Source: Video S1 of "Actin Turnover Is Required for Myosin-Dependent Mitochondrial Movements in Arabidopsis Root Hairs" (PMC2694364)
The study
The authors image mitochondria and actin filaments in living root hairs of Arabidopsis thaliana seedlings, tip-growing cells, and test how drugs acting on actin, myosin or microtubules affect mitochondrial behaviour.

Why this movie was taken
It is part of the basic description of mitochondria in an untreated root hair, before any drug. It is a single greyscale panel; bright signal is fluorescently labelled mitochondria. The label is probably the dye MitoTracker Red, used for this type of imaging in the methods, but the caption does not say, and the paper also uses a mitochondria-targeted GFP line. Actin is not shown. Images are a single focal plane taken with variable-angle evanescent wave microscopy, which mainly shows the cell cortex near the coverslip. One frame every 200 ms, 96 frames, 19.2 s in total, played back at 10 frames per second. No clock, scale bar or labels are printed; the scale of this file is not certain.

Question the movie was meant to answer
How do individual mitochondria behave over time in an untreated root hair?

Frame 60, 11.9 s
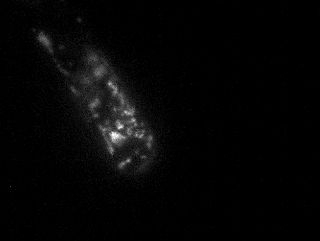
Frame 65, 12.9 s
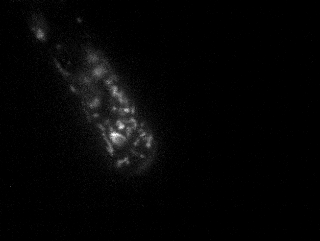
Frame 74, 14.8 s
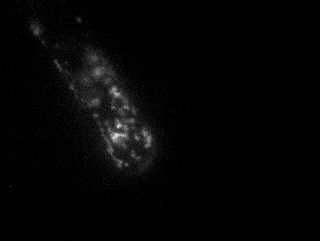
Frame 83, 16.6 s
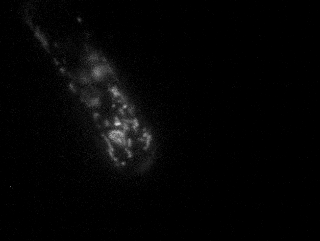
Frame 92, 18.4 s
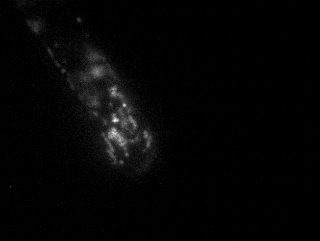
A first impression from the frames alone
The later runs may be instalments pulled from one parked strand. Seen: the first traveller passes at about 11.5 s and a strand remains along its path. The next three travellers draw out of that strand instead of visibly arriving from the subapex. By the end the strand has broken down to small dots, one of them near a site occupied since the start. Inference: a long mitochondrion, or a tethered group, may be paid out piece by piece by repeated pulling, with the tether setting how much leaves each time. Passing mitochondria that briefly overlap the residents are the main alternative.

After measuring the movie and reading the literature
A parked mitochondria cluster refills between departures
In one root hair, mitochondria leave a parked cluster one after another, but the cluster clearly brightened again before two of the three later departures and held small mitochondria from the start, so it looks more like a parking place with arrivals and departures than one strand paid out in pieces.

Some tests needed here failed or could not be run. A search for travellers arriving from the tip side, not tied to a drawn path, did not beat its reversed control. No label conversion, actin channel or depth information exists, so pulling, tethering, fusion and division are untested. All counts come from one cell.

Along the left flank, one large mitochondrial body moves from the subapex towards the base, and three smaller ones then seem to be drawn from a strand in its wake. The first reader asked whether they are instalments from one parked strand.

What is seen: strand signal rises after the large body passes (1201 to 2138) and falls at 3 of 3 later departures, by 982, 991 and 778 units, more than its ordinary variation. Material in the strand window does leave. Two slow bodies also left this site early in the movie, before the large one came, with no visible feeder. That favours release of mitochondria already parked there, though not a strand laid down by the large body.

Against a single store, two small dots are resolved at nearly the same places in the first frames, just before the large body arrives, and at the end. The final breakdown into dots is mostly a return to that state. The strand also brightens again before departures: by 1005 and 642 units for the third and fourth travellers, beyond the largest ordinary rise of 513, but by only 441 for the second, which is not beyond it. Refilling is therefore clear in 2 of 3. Summed falls are 2751 units and net loss 664, or 24%.

Arrival from the tip side is supported for 1 of 3, the fourth traveller, and only on paths drawn after seeing the kymograph (p 0.05 for the main path; a second feeder beat 62 of 62 time shifts). The third is weak and the second cannot be separated. I withdraw the comparison of body brightness with strand loss, because bodies brighten as they move baseward even without a feeder.

The best reading, at about 60%, is a parking place of separate mitochondria that some leave and others join or pass. That the refills are arrivals is inferred; depth changes may contribute. The second traveller could be a piece of the large body left briefly behind.

The other two movies cannot test this. The source paper already reports moving, paused and immobile mitochondria in this movie, with pauses in Fig 2 and contact in Fig 6, but not this strand. The finding is of low interest.

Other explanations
(1) T1 parks part of itself and T2 is that piece leaving, T3 and T4 being separate: about 15%. For: strand gains 937 after T1; T2's rise (+441) is within ordinary variation and its fall (982) about equals T1's gain; no separable feeder. Against: residents and earlier departures at the site mean no remnant is needed. (2) Instalments from one long mitochondrion or tethered group for T2-T4: about 12%. For: falls at 3 of 3; two earlier bodies also left there; T2 and T4 shorten after leaving (18.5 to 7.5-8 px). Against: refills before T3 and T4, discrete dots before and after, T4 feeder paths. (3) Focus or depth changes of static mitochondria: about 10%. For: single-plane, depth-weighted imaging; T1's own integrated signal varies 2445-4366 as it moves. Against: bodies travel 20-50 px and the isolated dot is steady. (4) Bleaching or drift: too slow and small to make the sawtooth.

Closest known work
Nearest: PMC2694364 (opened, the source): the same movie's moving, paused and immobile mitochondria, and Fig 6 contact on a cable. Left as new: only the description of one site that loses and regains signal in one cell. PMC3953408 (selected passages opened): mitochondrial turnaround on circular actin in Arabidopsis root hairs; same cell type, no piecemeal departure in passages read. PMC4585081 (selected passages): Arabidopsis mitochondria stretched with ER, and a fragment leaving a giant mitochondrion; light-triggered, over minutes. PMC4705540 (selected passages): in fly axons passing mitochondria fuse with and divide from stationary ones; another organism, with photobleaching tests absent here. PMC10998583 (selected passages): pulling force draws tubules from mammalian mitochondria, which then divide.

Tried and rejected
A ledger of body brightness against strand loss (bodies about 4,430, net loss 664) is withdrawn as evidence: before T1, bodies leaving the site gained 2449 while the strand lost 1302 from its f8-10 level, with no tipward feeder, and T1's own signal varies 1.8-fold. Body gain exceeds strand loss even there, so only strand units are compared. The T4 track in a check was limited to 4 px around a drawn path; the unconstrained search in a check was dominated by the T3 brightening and did not exceed its reversed control for T4. T2 refill rejected as ordinary variation. T2 feeder inseparable from T1 and full-length T4 paths borderline (p 0.04-0.05). Refills stayed positive for five strand windows. Image-registration drift (up to about 2 px) reflects moving contents.

